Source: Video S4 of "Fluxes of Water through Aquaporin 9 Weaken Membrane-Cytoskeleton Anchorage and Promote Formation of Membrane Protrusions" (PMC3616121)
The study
The authors express the water channel aquaporin 9 (AQP9) in cultured human HEK-293 cells and use live imaging to ask how water movement through it and the actin cytoskeleton relate to the cell's membrane protrusions, such as filopodia (thin finger-like extensions) and blebs.

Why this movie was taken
It tests a local drop in osmolarity. A HEK-293 cell stably overexpressing GFP-AQP9 (shown in grey; brighter means more GFP-AQP9, a membrane protein) is filmed as an optical section while water is released from a micropipette close by, at 4000 hPa. Four panels side by side, labelled 1 s, 2 s, 4 s and 8 s injection, show what appears to be the same cell with releases of different length. A white arrow marks the duration of each release. Cells were kept in a Krebs-Ringer glucose buffer with calcium. Frames are 2 s apart; the printed clock runs from 0 to 64 s. Scale bar 10 µm.

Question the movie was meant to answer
Does the shape of the cell or its filopodia change around a local water release, where and when, and does the duration of release matter?

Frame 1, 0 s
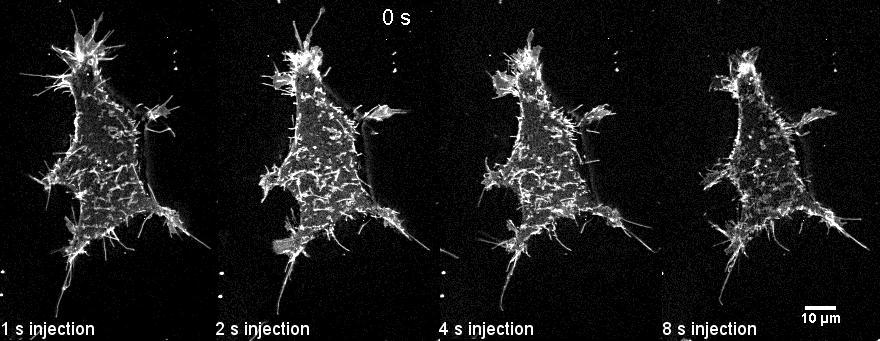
This HEK-293 cell is at rest, attached and tapering into several anchored corners, and it carries GFP-AQP9 throughout its plasma membrane. GFP-AQP9 is brightest along the cell margin, in the short ridges over the body and in the filopodia, where folded membrane packs more channel into the section, though local enrichment is also possible. Actin is unlabelled, but filopodia are generally supported by parallel actin bundles, with a contractile cortex under the rest of the membrane. AQP9 passes water in whichever direction the osmotic gradient dictates.

Water from the pipette should dilute the saline on one side, so water would enter there first, raising local volume and pressure. The membrane could then swell smoothly, detach from the cortex as a bleb, or give rise to new protrusions; the pipette jet might also simply bend the filopodia.

No release is marked yet. All four panels show long retraction-fibre-like processes at the lower corners, a leaf-like protrusion on one flank and a ruffled, spiky apex. The cell is not identical at each start: filopodia are most numerous around the apex before the 1 s release, fewer but with one very long shaft before the 2 s release, and the cell is dimmer with a sparser apex before the 8 s one. If the trials were consecutive, bleaching or earlier releases may contribute, so each panel is best compared with its own baseline.

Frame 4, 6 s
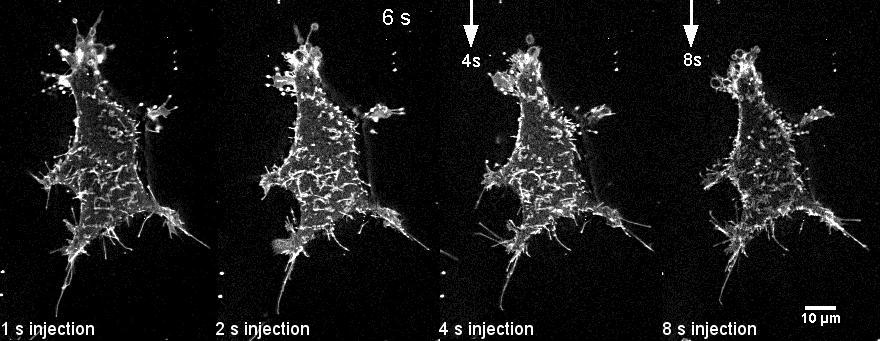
The filopodia nearest the presumed water source swell at their tips within about 2 s of the release. At 4 s, when all four releases are marked, they are still slender. By 6 s those at the apex and on the upper flank protrusion have shortened and carry rounded, GFP-AQP9-lined knobs; the longest side filopodium of the 1 s cell loses at least 4 µm. Some knobs are hollow rings, clearest at the apex in the 2 s, 4 s and 8 s panels. The lower filopodia and the overall cell outline barely change, so the response is local.

Water probably enters these thin tubes faster than it can equilibrate with the cell body, lifting membrane off the actin core into a bulb. Membrane drawn into the bulbs could explain the rapid shortening, though actin collapse is possible. A jet alone would bend filopodia rather than round their tips, and in a companion movie added water knobs the filopodia while added isotonic buffer leaves them slender.

One second is enough to trigger this. The 2, 4 and 8 s trials have had similar exposure so far, so their present differences more likely reflect starting shape than duration.

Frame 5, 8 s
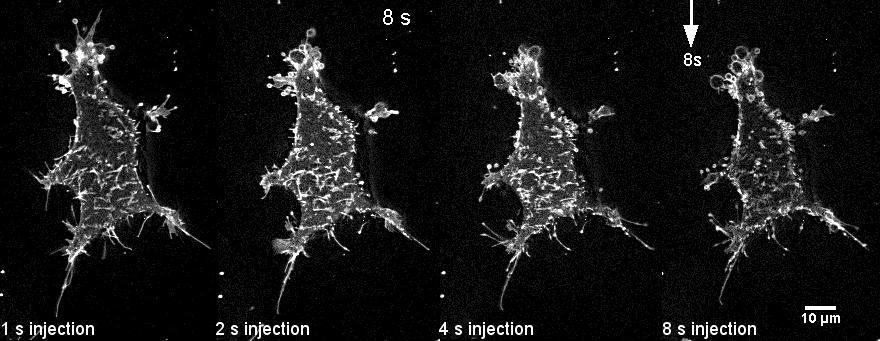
Swelling is now spreading from the apex down the cell when water keeps flowing, so release duration begins to matter. In the 4 s trial, whose release has just ended, and in the ongoing 8 s trial, knobs and small rings line the upper margins and rows of knobs appear on filopodia of the lower flank protrusion. In the 8 s cell even short filopodia at the lower corner gain small tip knobs. The 2 s cell's apical rings still enlarge after its release, probably from residual dilution or continuing water entry. The 1 s cell's response also outlasts its water: its knobs draw back toward the cell, and the longest side filopodium loses about 2 µm more, though one long apical filopodium remains.

Near the apex of the 4 s cell, a flat, evenly labelled sheet becomes a GFP-AQP9 rim around a dark interior, as expected if water parts its two membranes and the section cuts the lumen. Separate bulbs probably fuse or retract into larger blebs; the outermost ring no longer stands apart. The cell body outline and the long anchored processes hold, probably through cortex, adhesion and weaker dilution. Baseline differences still blur the 4 s versus 8 s comparison.

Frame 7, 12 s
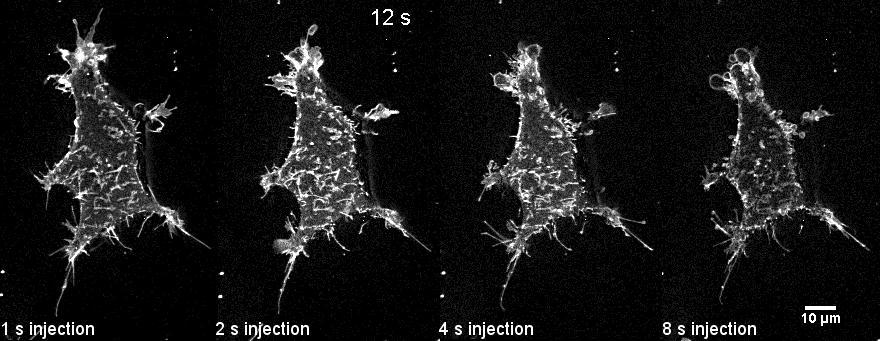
The filopodia begin to reverse their swelling once the water stops, while the larger apical blebs persist. In the 2 s cell, the small knobs along the upper margin have given way to short spikes. The 4 s cell keeps its knobs about 2 s longer, then it too shows thin spikes at the upper flank and on the lower flank protrusion. The 1 s cell's filopodia also look more slender.

Saline probably mixes back in, drawing water out of these tiny bulbs, perhaps partly through AQP9, which conducts both ways. Spikes reappearing at the same sites suggest that actin cores survived or regrew quickly; neither is visible directly.

During the 8 s release, neighbouring apical rings coarsened into fewer, larger, GFP-AQP9-lined blebs, the largest about 5 µm across, consistent with fusion or continued inflation. Its marker is now gone, and bulbs on the lower flank protrusion are already shrinking, whereas those on the upper flank persist. Recovery therefore seems to start where dilution was probably weakest. Small bulbs begin to shrink within a few seconds of the end of each release, so longer releases recover later mainly because the water stops later; they also leave larger blebs, though baselines differ.

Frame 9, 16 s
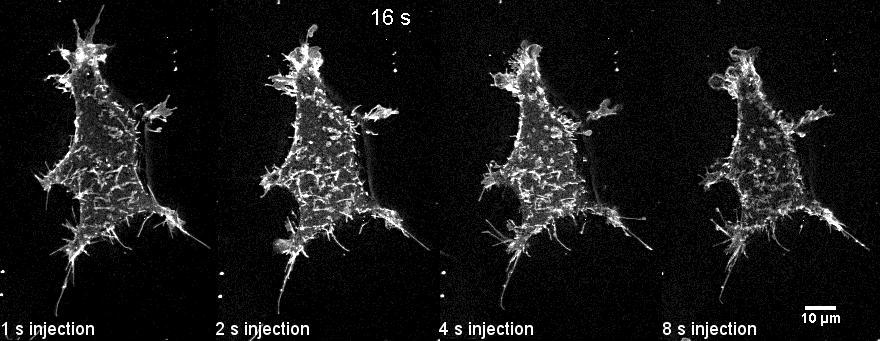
The 8 s cell is now deflating, with its small bulbs emptying before its large blebs. By 14 s most knobs along the upper flank have given way to short processes, and the flank protrusion is again spiky and joined to the cell by a GFP-AQP9-lined strand. The topmost apical bleb flattens by 14 s and is crumpled by 16 s, while the one beside it shrinks. Large blebs empty in the other trials too: the 2 s cell's apical bleb loses its dark lumen by 16 s, and the 4 s cell's side bleb folds while its topmost one starts to fill with label. The 1 s cell barely changes.

Water probably leaves as saline mixes back, and small bulbs, with more membrane per volume, should empty sooner. Crumpling suggests that volume falls faster than membrane is retrieved.

As the blebs empty, new GFP-AQP9 rings and spots, about 1-2 µm across, appear over the body: several in the 4 s and 8 s cells, about two in the 2 s cell and none in the 1 s cell. Nearby ridges keep their pattern, so a focus shift is unlikely. They are probably inward pockets; in other adherent cells, restoring osmolarity makes such pockets as expelled water is trapped beneath the cell (PMC4490354).

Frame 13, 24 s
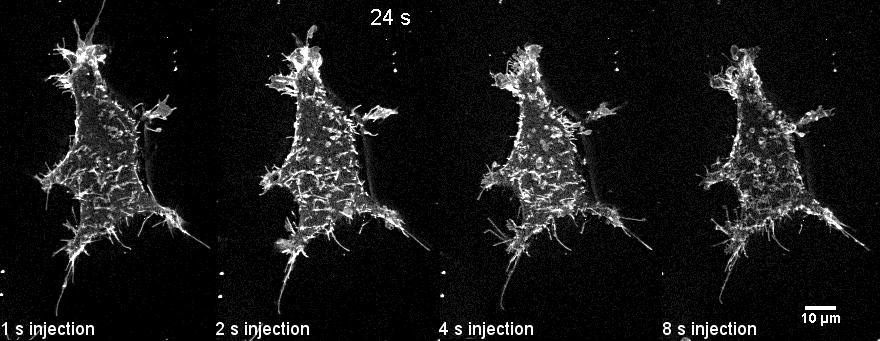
The 8 s cell moves from deflating its blebs to remodelling the membrane they leave behind. Its side bleb at the apex loses its dark lumen by about 18 s and folds into a smaller, GFP-AQP9-lined sac by 20 s. At 20-24 s, fine spikes project from and beside this remnant. They may be new actin-driven filopodia, or old cores and folds exposed as the membrane collapses; unlabelled actin leaves this open. The topmost bleb persists as a narrow loop.

The 4 s cell goes further back: its topmost bleb refills evenly with label and is again a flat, cornered sheet by about 20 s, as expected if its two membranes close together once the water leaves. Its side bleb is also giving way to spikes.

The new GFP-AQP9 rings over the 8 s cell's body sharpen by 18-20 s and last to 24 s, whereas the clearest new ring in the 4 s cell fills into a soft patch by about 20 s. Rings that arise as the outward bulbs empty are more likely inward pockets than swollen surface protrusions, although no dye marks their lumen.

The 1 s cell's apical filopodium lengthens by at least 3 µm, probably by actin polymerisation, and a second apical filopodium faintly returns in the 2 s cell.

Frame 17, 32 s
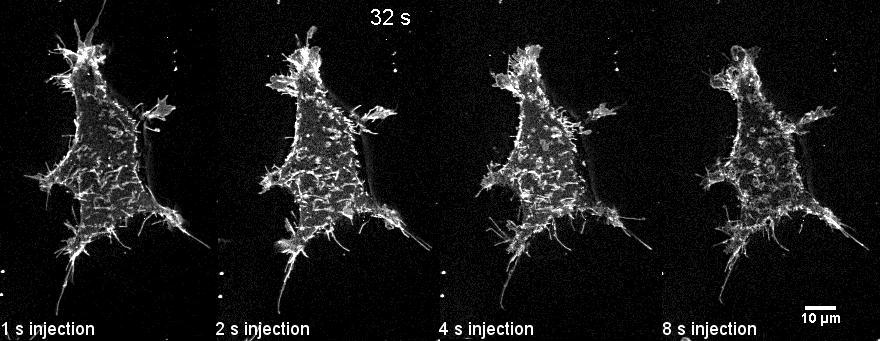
The cell has entered a slow recovery phase: most of the water-driven volume change appears over, and what remains is gradual membrane reshaping. In the 8 s cell, the knobbed process beside the upper flank protrusion thins into a spike, while a fine filopodium reaches slightly further from the lower flank protrusion. The 1 s cell also extends a longer spike there, probably by actin polymerisation, so this outgrowth is not specific to long releases.

The 8 s cell's apical remnant stays folded and spiky, with small dark gaps between its folds, and the narrow topmost loop opens into a wider hook around a dark space, probably as its slack membrane unfolds. Residual membrane probably needs retraction or endocytosis, which are slower than water flow.

The small GFP-AQP9 rings over the body largely hold their positions about 20 s after release. Because exposed bulbs emptied within seconds, this persistence favours inward pockets; in other cells such pockets take about 3 min to be resorbed, with help from actin (PMC4490354). The 2 s and 4 s cells barely change.

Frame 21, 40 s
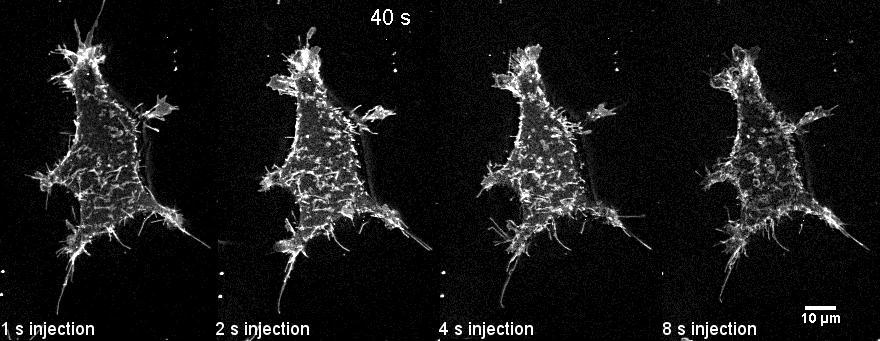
The cell has settled into a near-steady state, so the rapid water exchange is probably over and only slow membrane and actin remodelling continues. No new swelling or blebbing appears in any trial, which fits a response driven by the dilution itself rather than lasting damage to the cortex.

The 8 s cell still carries its topmost apical hook and the folded, spiky lobe beside it, both with dark spaces. If osmolarity has recovered, this leftover membrane is no longer under strong swelling pressure, and its removal probably waits on slower retraction or endocytosis. A thin spike lengthens at the tip of its leaf-like flank protrusion.

The small GFP-AQP9 rings over the body stay in place about 28 s after that release, and one near the middle is a round, clear ring. This stability fits inward pockets, each probably still holding trapped fluid.

The 1 s cell begins to push out a small rounded sheet at a lower corner, probably ordinary actin-driven spreading, since swelling there was never seen. The 2 s and 4 s cells show only minor filopodial movement, and the long anchored processes hold, so duration now shows mainly in the membrane left behind.

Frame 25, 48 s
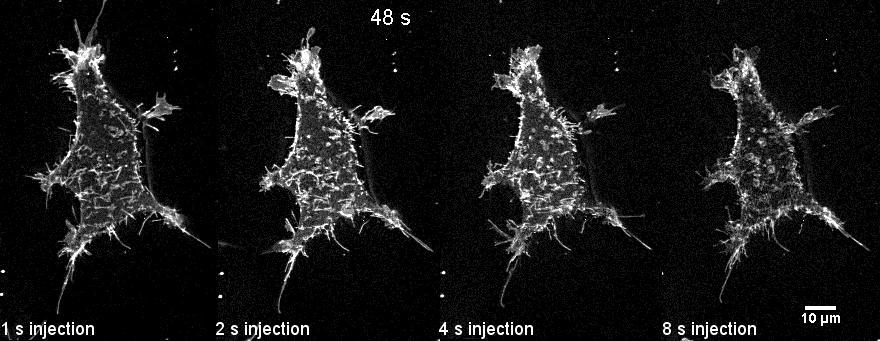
The cell remains in slow recovery, with ordinary membrane remodelling now more evident than any water-driven change. In the 1 s cell, the upper edge of the leaf-like flank protrusion sharpens into two short prongs by about 44 s and keeps them, and the sheet at a lower corner keeps widening. Some GFP-AQP9 ridges over its body also shift and join into longer lines. Local actin assembly probably drives these changes, although membrane folding or slight movement through the optical section could contribute. They come more than 35 s after the shortest release, so they more likely reflect baseline motility than delayed swelling.

The 8 s cell keeps its folded apical lobe, so the leftover membrane is still not fully resolved. The rings over its body start to close: they held dark centres at 40 s, but by 48 s label fills several centres and they look more like spots. Their trapped fluid is probably draining; in other cells, pockets that lose their water collapse into bright membrane accumulations before being resorbed (PMC4490354). The 2 s and 4 s cells barely change, and the long anchored processes hold in all four trials.

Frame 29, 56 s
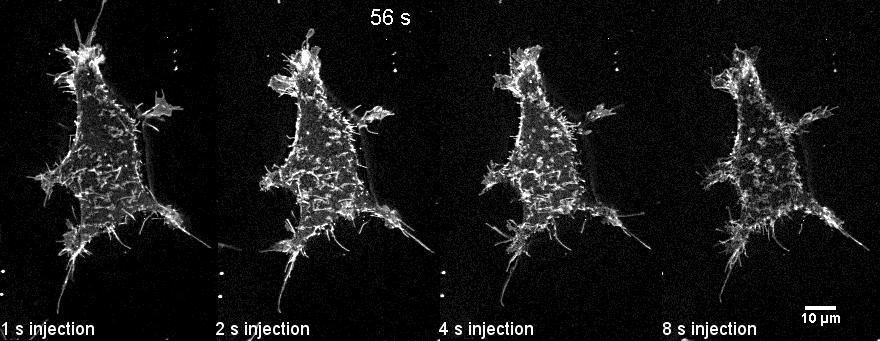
The cell stays in its slow recovery state, with no new swelling or blebbing. In the 8 s cell, the folded apical lobe remains more than 40 s after its release ended. Water moved in and out within seconds, so this leftover shape is probably limited by how fast the membrane and cortex can be reorganised, not by water flow through AQP9.

The 8 s cell continues to close the rings over its body: by 56 s the largest has lost its dark centre and become a bright, compact spot at the same place. This fits an inward pocket whose fluid has drained while its membrane remains, although a small change in depth through the section could add to it. The patches over the 4 s cell only fade slightly, little more than the general dimming of its label.

The 1 s cell goes on spreading its sheet at a lower corner, so this cell still remodels actively far from where it swelled. Marginal spikes on the 4 s cell's upper flank shift only slightly, as expected of ordinary actin turnover, and the long anchored processes hold in all trials.

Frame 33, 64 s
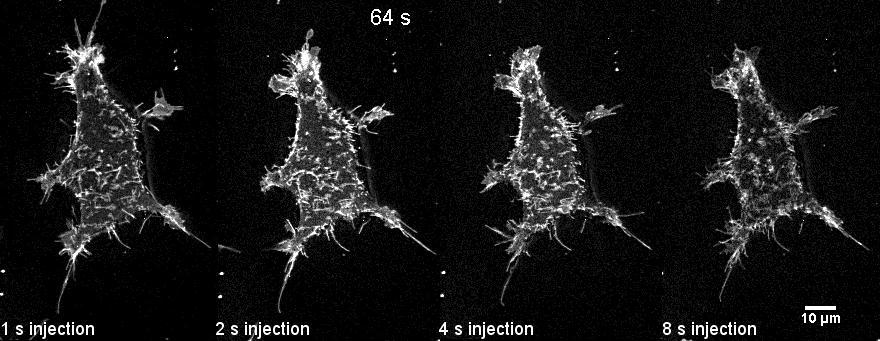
The cell ends the recording still in slow recovery, with no new swelling or blebbing in any trial. The 8 s cell keeps its folded apical lobe about 50 s after its release ended, and most rings over its body are now spots, so the leftover membrane is not fully cleared. In the 4 s cell, folds beside the topmost apical sheet rearrange slightly, leaving a clearer GFP-AQP9 rim around small dark gaps. The 1 s cell's corner sheet is at its widest, having gained roughly 10 µm² since 32 s. With no further dilution, these are probably membrane and actin remodelling, though a slight focus shift could contribute.

Across the movie, filopodia nearest the presumed water source swelled within about 2 s, and a 1 s release was enough. Longer releases spread the swelling, enlarged the blebs and left more rings over the body, while the anchored lower processes held. This fits local water entry outpacing membrane-cortex attachment. A companion movie in which added isotonic buffer forms no knobs supports an osmotic cause, but without an isotonic jet or a cell lacking AQP9 this movie cannot isolate the force or AQP9's contribution, and unequal starting shapes limit the duration comparison.

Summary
Water released beside this HEK-293 cell probably enters the nearest filopodia faster than it can spread into the cell body. Their membrane, labelled by GFP-AQP9, is thought to lift off the actin core. At 0-4 s the filopodia are slender; by 6 s, about 2 s after the release starts, those at the apex and upper flank have shortened and carry rounded knobs or hollow rings.

With continued release, swelling spreads down the flank by 8 s. In the 8 s trial, neighbouring rings coarsen into large apical blebs by 12 s. Small bulbs shrink within seconds after release ends, probably as saline mixes back and water leaves, and thin spikes reappear. Large blebs in the 2 s, 4 s and 8 s cells lose their lumen between about 14 and 20 s: the 4 s cell's topmost one closes back into a flat sheet, and the 8 s cell's crumple into folds. As they empty, new rings and spots appear over the body, probably inward membrane pockets; in the 8 s cell these fill into spots after about 40 s. At 64 s that cell still has a folded apical lobe. The long anchored lower processes hold throughout.

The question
Shape clearly changes around a release, mainly in filopodia rather than the whole cell. The change appears at the apex and upper flank by 6 s, and 1 s of release is enough. Duration appears to matter: the largest blebs rise from small knobs (1 s) to about 4 µm (2 s and 4 s) and 5 µm (8 s), swelling reaches further down the cell, and more rings form over the body afterwards (none, about two, then about seven in both the 4 s and 8 s cells). Recovery of small bulbs starts within a few seconds of the end of each release, so it is not clearly slower after longer ones, but more folded membrane remains.

The movie answers when and where clearly, but duration only partly. Starting shapes differ, each duration is shown once, and the trials appear consecutive. A companion movie shows knobs after added water but not after added isotonic buffer, which supports an osmotic cause. Without an isotonic jet or a cell lacking AQP9, neither the jet's force nor AQP9's role is isolated.

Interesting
1. Recovery is incomplete. The 1 s cell loses its long side filopodia near the apex by 8 s and has not regrown them to full length by 64 s, while its apical filopodium lengthens by at least 3 µm by 24 s. Late in that trial a sheet also spreads at a lower corner. Dilution may reset which actin bundles survive. Fairly sure of the shapes, unsure of the cause; test with an actin marker and isotonic jets.

2. The body rings appear only after the water stops, at about 14-18 s, while nearby ridges hold their pattern. A companion movie of a whole-cell water addition shows similar rings as its knobs shrink. In other cells, restoring osmolarity makes inward pockets of trapped, expelled water, which collapse to bright spots when it drains (PMC4490354). Sure of the timing, moderately sure of the identity; test with z-stacks and an extracellular dye.

3. The trials were probably consecutive, from 1 s to 8 s: the apex ending each of the first three trials matches the start of the next better than any other start. Earlier releases may thus alter membrane reserve or cortex and influence later blebbing and ring number. Fairly sure of the order, unsure of the effect; test with randomised durations and one release per cell.

